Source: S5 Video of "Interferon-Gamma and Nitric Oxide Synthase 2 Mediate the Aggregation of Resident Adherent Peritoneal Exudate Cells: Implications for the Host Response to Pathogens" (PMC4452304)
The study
The authors culture adherent peritoneal exudate cells (APECs) from mice; these are about 80% macrophages, with a minor B220-positive population. They test what interferon-gamma, nitric oxide made by Nos2, and the cytoskeleton do to cell shape, movement and cell-cell contact.

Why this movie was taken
It is one of a set of live recordings comparing untreated, interferon-gamma-treated, Nos2-/- and cytoskeletal drug-treated cells. Here wild-type C57BL/6 APECs received 10 μM cytochalasin D, which depolymerizes actin; the caption lists no interferon-gamma. It is a single greyscale transmitted-light panel with no fluorescent marker, 40X objective, 37°C and 5% CO2. Images were taken every 5 min, from 6 to 12 h after treatment, and played at 9 frames per second. No clock is printed; the file has repeated frames and its distinct-frame count does not exactly match 6 h at 5 min, so time per file frame is unsure. Scale bar 25 µm. The text at top left is a video software watermark.

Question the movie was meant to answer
How do these cells move, and what shapes do they take, over several hours with the actin drug present or after pretreatment with it?

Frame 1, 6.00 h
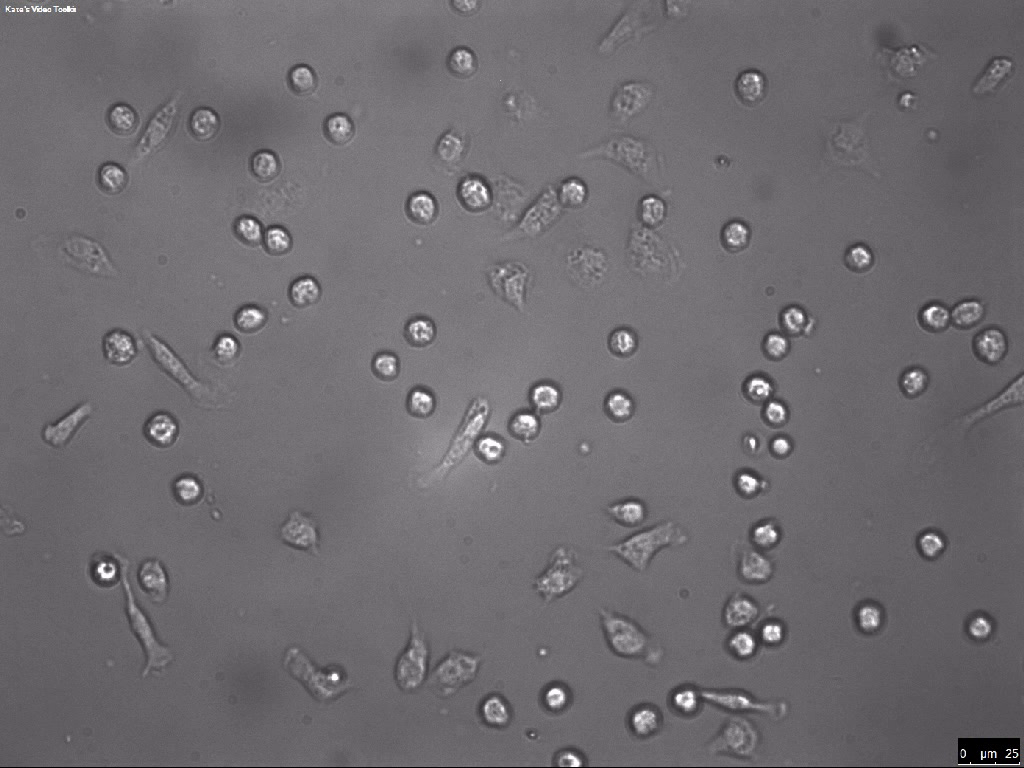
These are resident mouse peritoneal cells stuck to a culture surface, mostly macrophages with a minor population of B220-positive cells. Macrophages normally spread and crawl by polymerizing actin at the front into thin lamellae, gripping the substrate through integrin adhesions, and pulling in the rear with actomyosin, while microtubules help sustain long, polarized shapes. Cytochalasin D caps the growing barbed ends of actin filaments, so the experiment asks how much shape and movement survives when that machinery is impaired.

About 6 h after treatment began, the population is split. Many cells are compact, refractile spheres roughly 12 µm across, standing tall with little substrate contact; they could be macrophages that lost or never gained spreading, or B cells, which shape alone cannot separate. Others remain flat and granular, and several are spindles about 40 µm long, some with a thin tail or a flared, faint end resembling a lamella. Rounding is therefore not universal. The spread cells may keep older adhesions and microtubule support, or may have residual or recovering actin, especially if the drug was only a pretreatment. Some cells touch in pairs or short rows, but most stand apart. One frame cannot show whether the flared ends are advancing or merely persisting.

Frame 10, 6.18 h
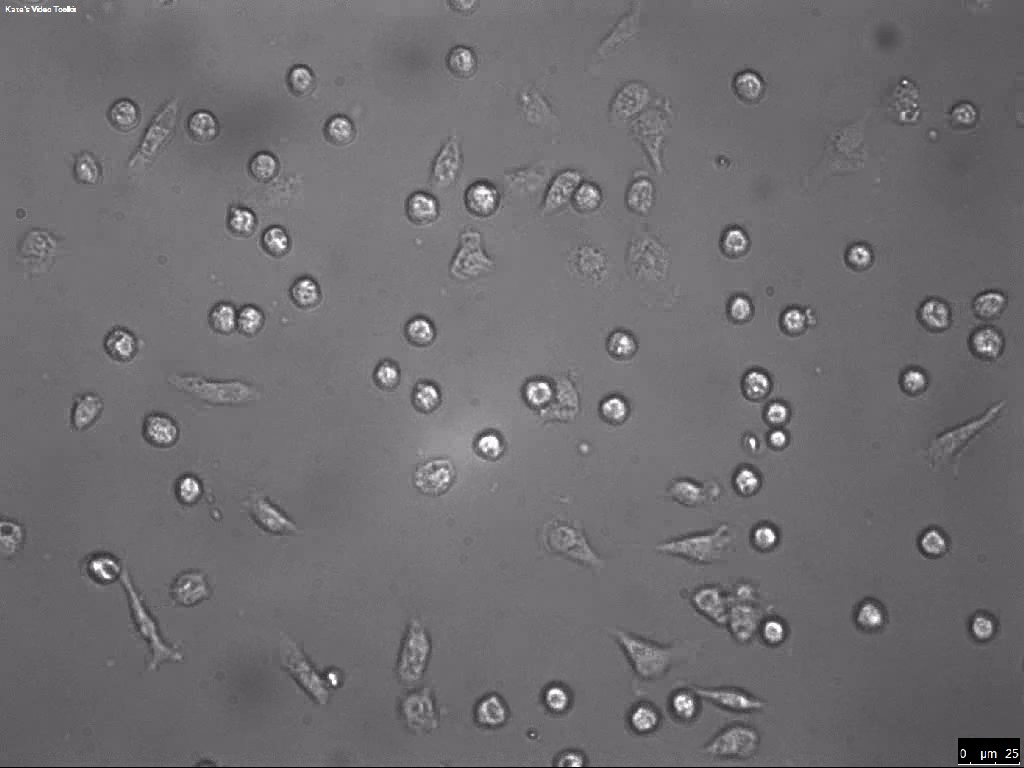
The spread cells, probably macrophages, are still crawling and reshaping within minutes, so their flared ends are not just leftovers of earlier spreading. A cell among the lower spread group stretches into a spindle, pushes out a thin process, then shortens into a triangle with a faint, veil-like margin. The central 40 µm spindle pulls in both ends and becomes a compact oval, separating from its round neighbour.

Rounding is reversible: one sphere in the short central row flattens against its partner and spreads around it, while a spindle near the field edge rounds up. Some spheres are therefore cells between spreading episodes, though most barely move and may be weakly adherent macrophages or B cells.

Such fast protrusion and retraction suggests appreciable actin turnover and contractility remain, through incomplete inhibition or recovery after pretreatment; microtubules could help but would hardly explain veil-like margins alone. Repeated frames make exact speeds unreliable.

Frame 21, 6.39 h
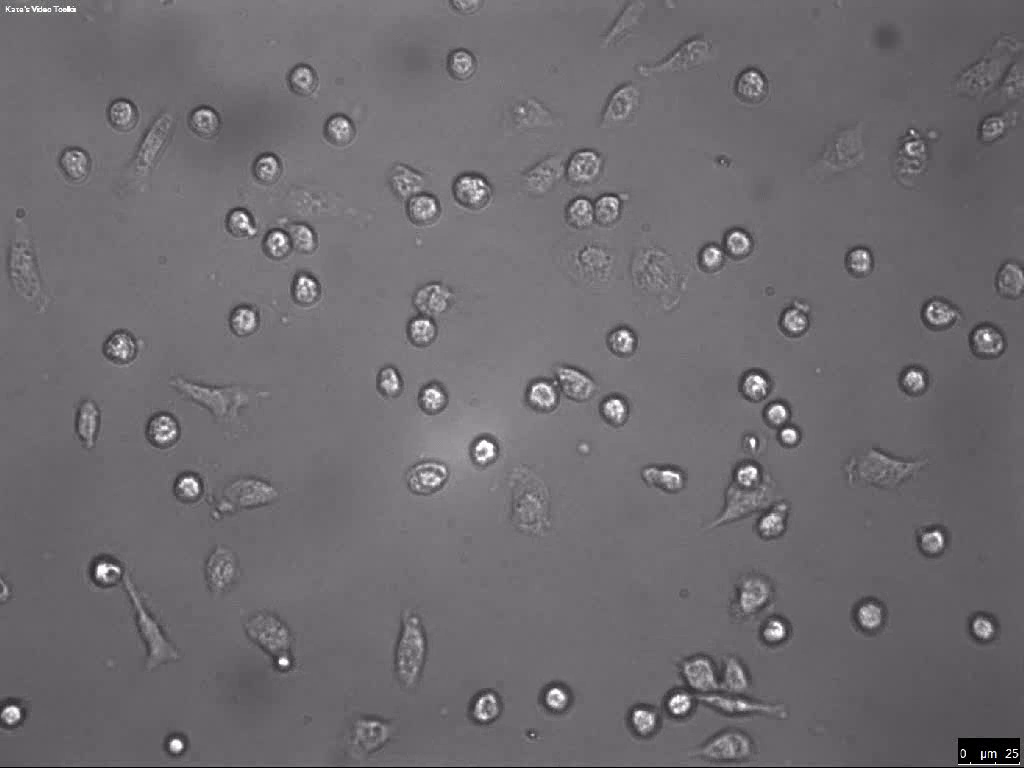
The population keeps remodelling, and locomotion is not limited to spindle-shaped cells: some compact cells also travel and change partners. One of a touching round pair leaves its partner, flattens as it crosses roughly 45 µm, then compacts against another round cell. A second sphere, on the other side of the field, shifts beside a stationary one, and a nearby oval cell rounds up against a sphere. These contacts may come from chance encounters or weak cell-cell adhesion; so few events cannot show attraction.

Spread cells, probably macrophages, also translocate. The right-hand spindle gives up its long axis and crawls as a broad, flat cell, while a lower spindle flares, extends a curled process and settles against round cells, trailing a tail. An elongated cell near the left edge extends a long thin process, then withdraws it.

Spreading, displacement and retraction together strengthen the case for residual or recovered actin dynamics. Most spheres still stay put, perhaps from weaker adhesion, drug sensitivity or cell identity.

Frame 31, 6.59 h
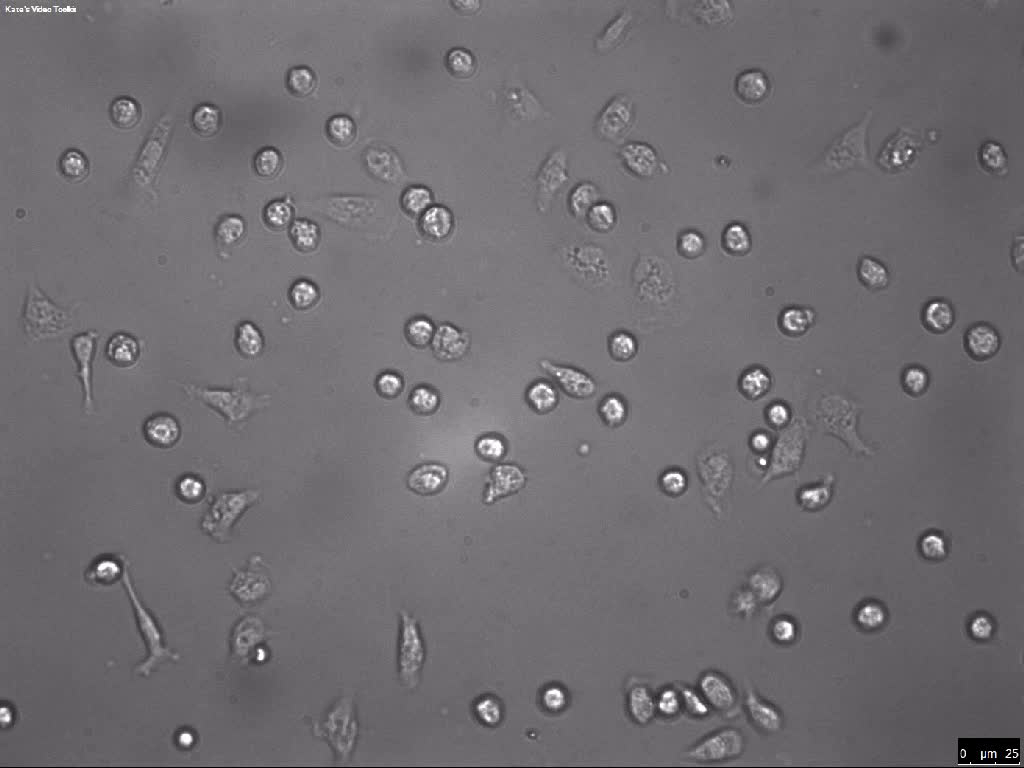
A weakly attached sphere can become a fully spread cell between two acquisitions. The round cell beside the triangular cell in the right-hand cluster flattens into a broad, granular disc, then narrows and draws out a tail. This one, at least, is probably a macrophage. The opposite switch happens nearby: the broad, faint central cell moves up to a sphere and contracts into a compact, refractile body with a short tail, while a two-lobed cell rounds up.

Some migration has clear front-rear polarity. A small oval cell at the left travels roughly 20 µm toward a sphere, broad end leading and thin tail trailing, and the right-hand flat cell also advances with a tail behind it. This suggests protrusion at the front and actomyosin pulling at the rear, so actin function seems only partly blocked or has recovered.

Long shape and travel can be uncoupled: the lower-left spindle beside its sphere and the lower-central spindle stay elongated almost in place, perhaps held by adhesions and microtubules.

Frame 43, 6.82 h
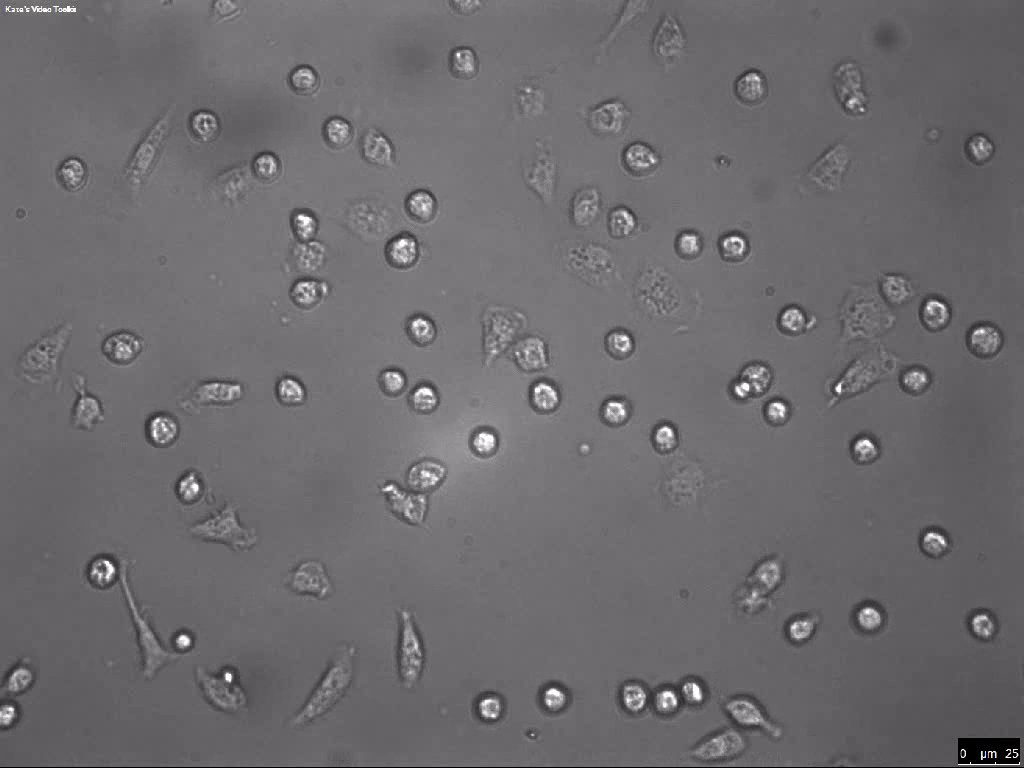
The spread cells, probably macrophages, make and break contacts as they travel, and touching does not commit them to stay together. The triangular cell in the right-hand cluster leaves its round neighbours and crawls roughly 45 µm, elongating as it carries off at its rear a refractile particle that had lain beside the spheres, so it collected the particle by contact; whether it is ingested or only stuck to the membrane is open. Ahead of it, the tailed flat cell also advances, then broadens into a disc.

Below them, a flat cell touches a sphere, which elongates and moves off. A thin strand joins the pair before they part, so part of the membrane probably stayed adhered while the sphere pulled free. Near the centre, a spread cell abandons its round partner and meets a former spindle that has likewise left its own.

This favours transient adhesion over stable junctions, and the crawling again implies working actomyosin. A smaller sphere reaches the lower-left spindle without visibly spreading, so it could be a motile lymphocyte or merely drifting. The anchored spindles and most spheres hold position, so responses remain uneven.

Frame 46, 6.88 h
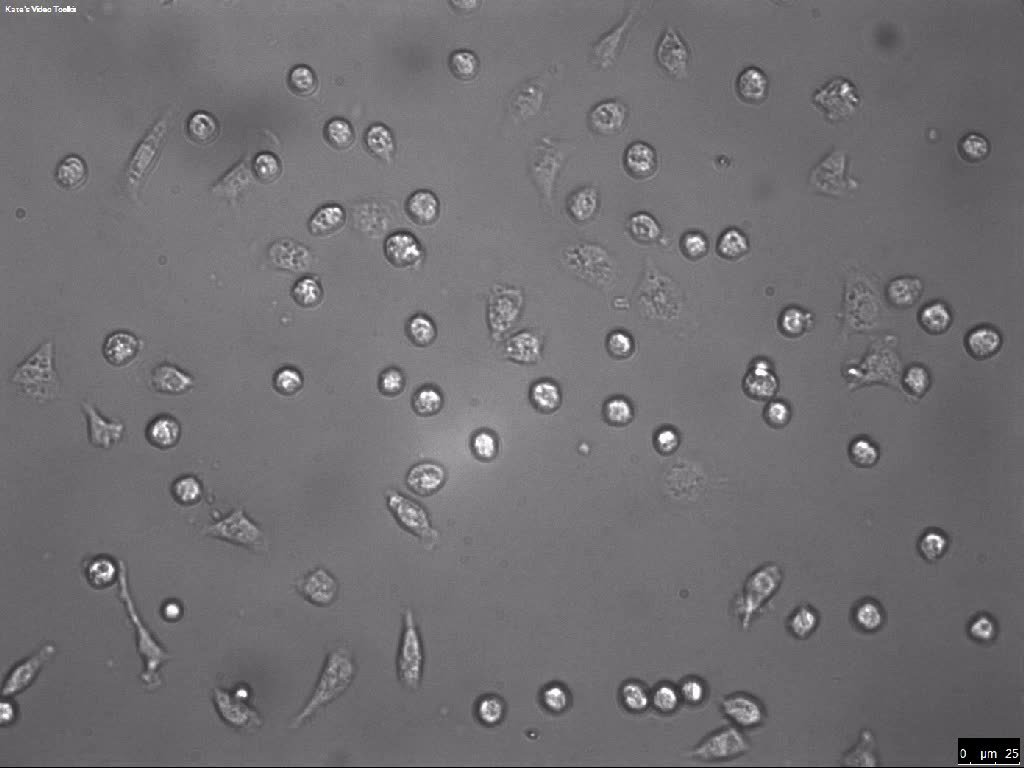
Front-rear polarity persists well enough for a protrusion to predict where a cell goes. The elongated cell on the left, probably a macrophage, had a faint, veil-like margin on its outer side; it has now moved roughly 15-20 µm that way and shortened into a teardrop with its narrow end trailing. That is what actin-driven protrusion followed by rear contraction would produce, though cell bodies can also be pulled along by other forces.

In the nearby column of three, the top sphere becomes oval and leaves its neighbour toward a flat cell, while the middle cell spreads more broadly and keeps touching the lower sphere. The crawling cell in the right-hand cluster shortens and broadens against a round cell, its refractile particle still on a short rear projection.

The anchored lower-left spindle narrows its flared end as the small sphere leaves without spreading, so even this long-lived shape is locally dynamic. Most isolated spheres remain put.

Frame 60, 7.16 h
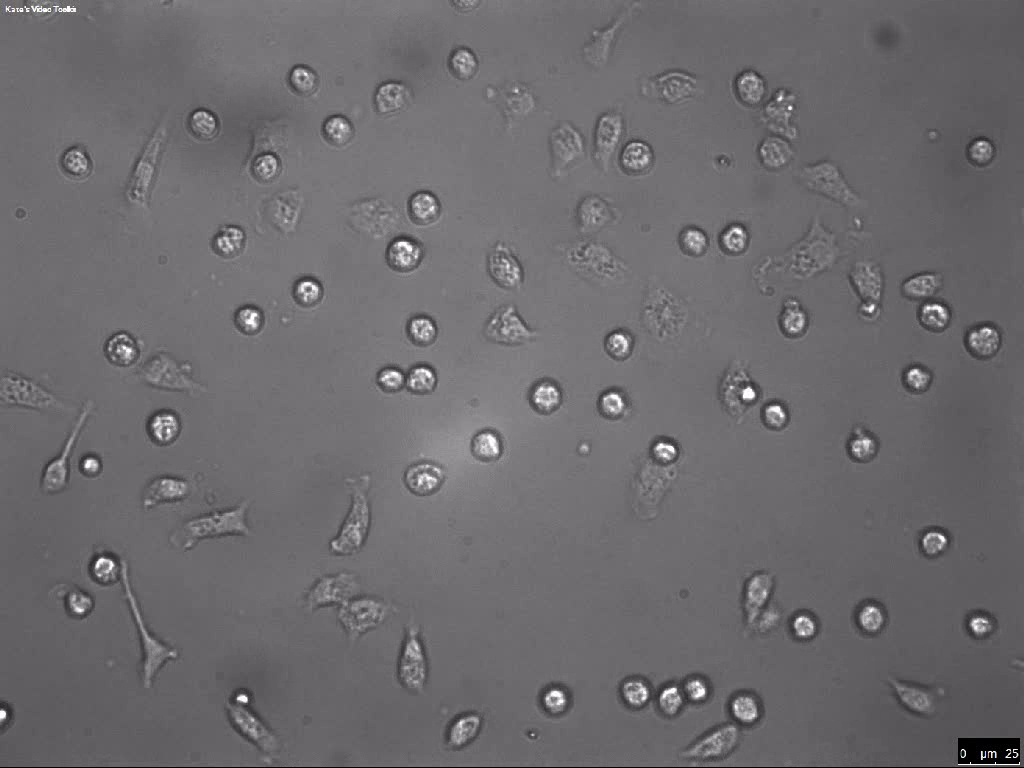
Spread cells, probably macrophages, reposition by anchoring a process and hauling the body along it. The small flared cell on the left first becomes a round body against a sphere, joined by a thin stalk to a spread end beside the larger flat cell. The body then gathers at that end, touching the flat cell, before setting off again with a tail roughly 25-30 µm long whose tip stays on the spot it has just left. Adhesion at one end plus actomyosin shortening would explain this, and lingering rear attachment the new tail.

Rounding stays reversible: the sphere next to the polygonal cell touches it briefly, then flattens. A round cell in the right-hand cluster that had been joined by a small sphere also spreads, and the small sphere now overlies its body, which cannot distinguish uptake from surface attachment.

Another small sphere, at the left, travels about 65 µm in a fairly consistent direction without spreading, passing the anchored spindle's tip. Nearby spheres barely move, so bulk flow is unlikely; low-adhesion amoeboid migration, perhaps of a lymphocyte, now seems more plausible.

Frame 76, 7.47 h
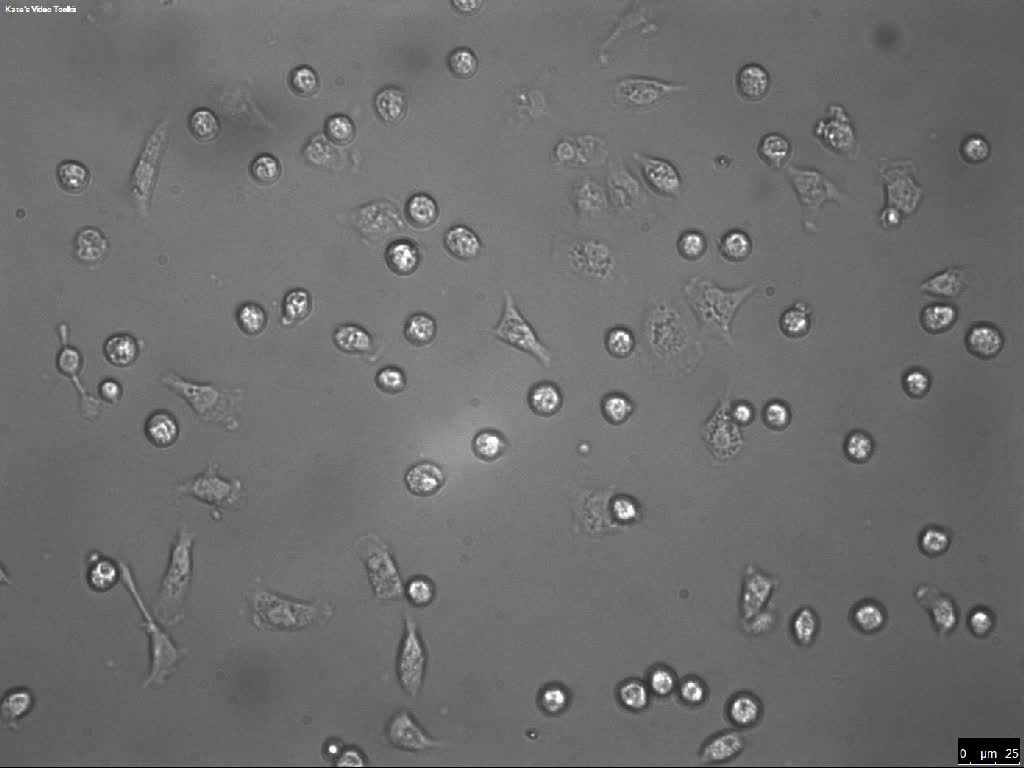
The spread cells, probably macrophages, keep enough traction to move with attached cargo. A flat cell right of centre crawls away while a sphere stays against its side and then its rear, travelling nearly 30 µm, though nearby isolated spheres barely shift. Towing through cell-cell adhesion is likeliest, but the sphere could be following actively. The right-hand cluster's crawler similarly covers about 40 µm with its refractile particle still at the rear.

The small sphere that overlay another macrophage in that cluster moves off to its edge and stays in contact there while the macrophage reshapes. This favours surface attachment over uptake.

Compact cells still travel: one of the central round pair leaves its partner and moves roughly 30 µm as an oval with a short process. Near the left edge, the stalked cell sets off the opposite way from before, then its body rounds while two thin processes remain, one flared; the flared one still ends on its earlier anchor spot. Contraction outpacing detachment, with microtubules holding the processes, could explain this; partial actin loss might favour it. Most spheres stay put.

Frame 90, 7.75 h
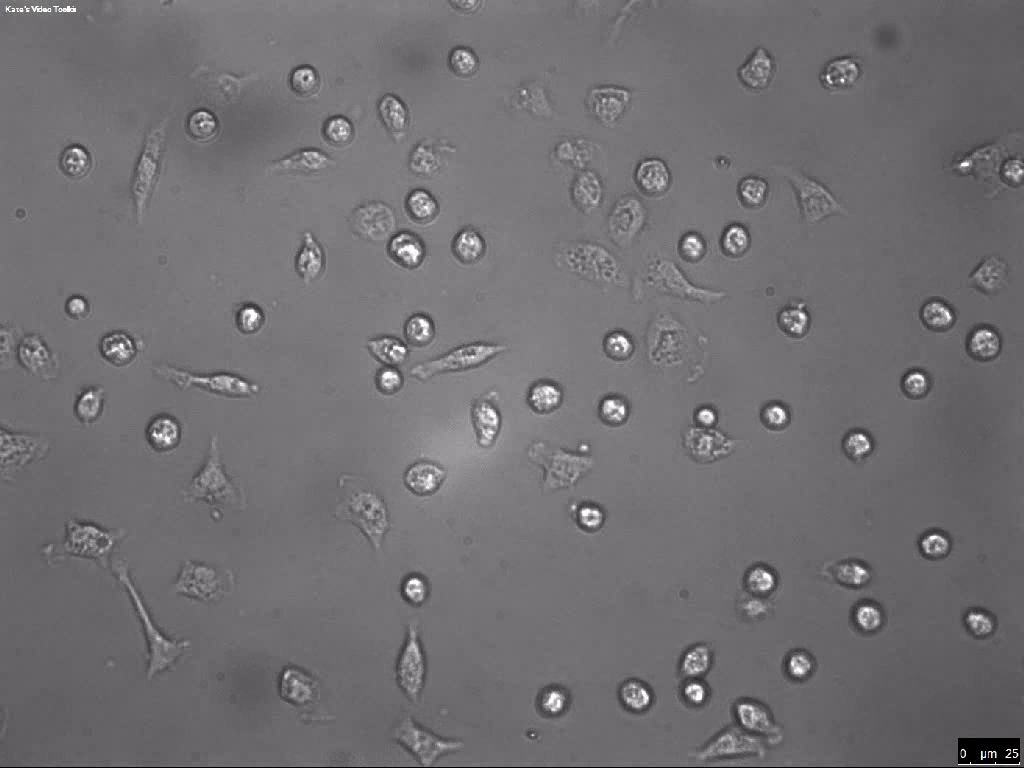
The cells are still trading between rounded and spread states, and some long-stationary spheres now mobilize, so staying round does not identify a fixed or inactive cell type. The sphere long parked at the anchored lower-left spindle's tip elongates, then spreads into a broad, granular cell, probably a macrophage. Near the centre, an isolated sphere lengthens without travelling far.

Contacts differ in strength. One sphere first travels with the flat cell it touches and ends up over its body as that cell contracts, as towing would predict; it then slips off with a short process and moves about 17 µm the other way while the flat cell respreads, so it can also detach and perhaps move by itself. Another flat cell keeps its small sphere attached. The right-hand particle-carrying crawler reaches a previously stationary sphere, and both shift onward by roughly 17 µm, suggesting pushing or adhesion.

The stalked cell at the left returns to its anchor spot, stretches about 35 µm the other way, and returns again as a compact oval, so one adhesion site is outlasting its fronts. A central spindle shortens into a triangle, then re-extends along a new axis without rounding. Rebuilding polarity this way fits residual or recovered actomyosin.

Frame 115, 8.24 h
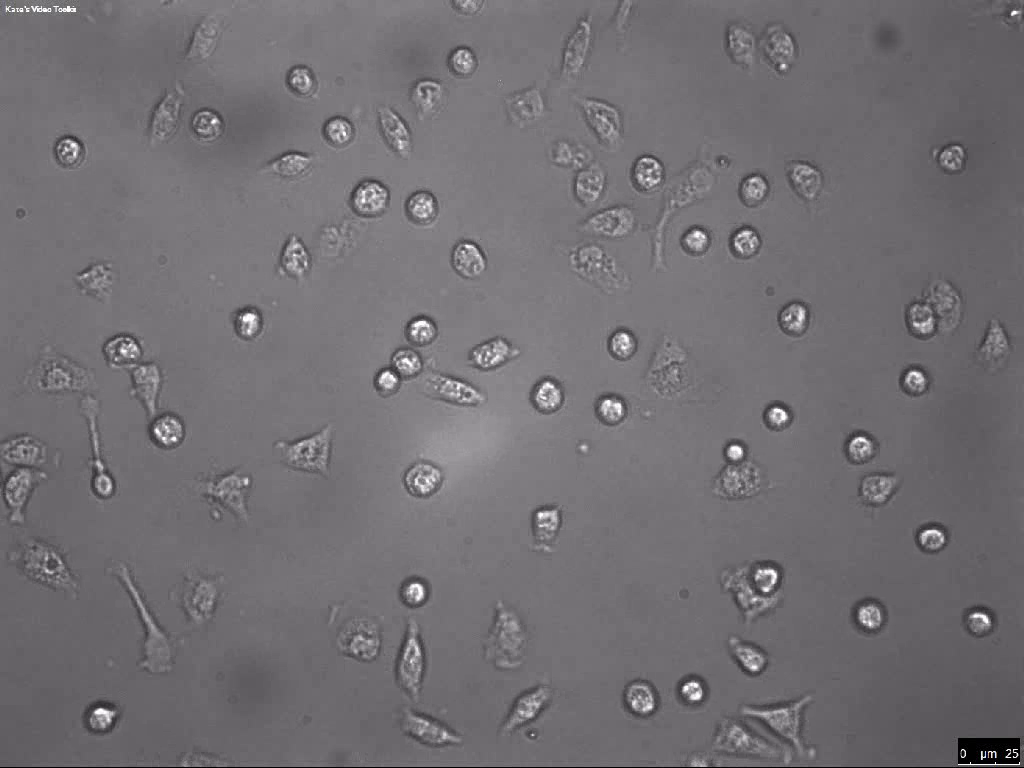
Crawling here runs through repeated cycles of extension, body contraction and respreading, and these cells, probably macrophages, can hold a general direction through them. The flat cell below the centre elongates, leads with a broad veil-like margin, contracts to an oval and flattens again roughly 70 µm away. A small particle it had been touching is fixed to the substrate and stays behind, so it is not material shed by the cell. The sphere it passes develops processes after contact, briefly linked to it by a thin strand.

Rear release often seems to lag. A cell in the central column travels about 40 µm trailing a 35 µm tail. The left-hand stalked cell goes out one way from its anchor spot, comes back, and goes out the other way, its body now at one end of a long stalk whose other end stays flared on that spot. Slow adhesion turnover or partial actin loss could explain this.

One flat cell and its small sphere shift together by about 18 µm while neighbouring spheres barely move, strengthening the case for towing. The particle-carrying crawler leaves the field with its sphere, and a sphere comes back without it, so they probably separated. Another cell crawls alongside the anchored lower-central spindle without dislodging it.

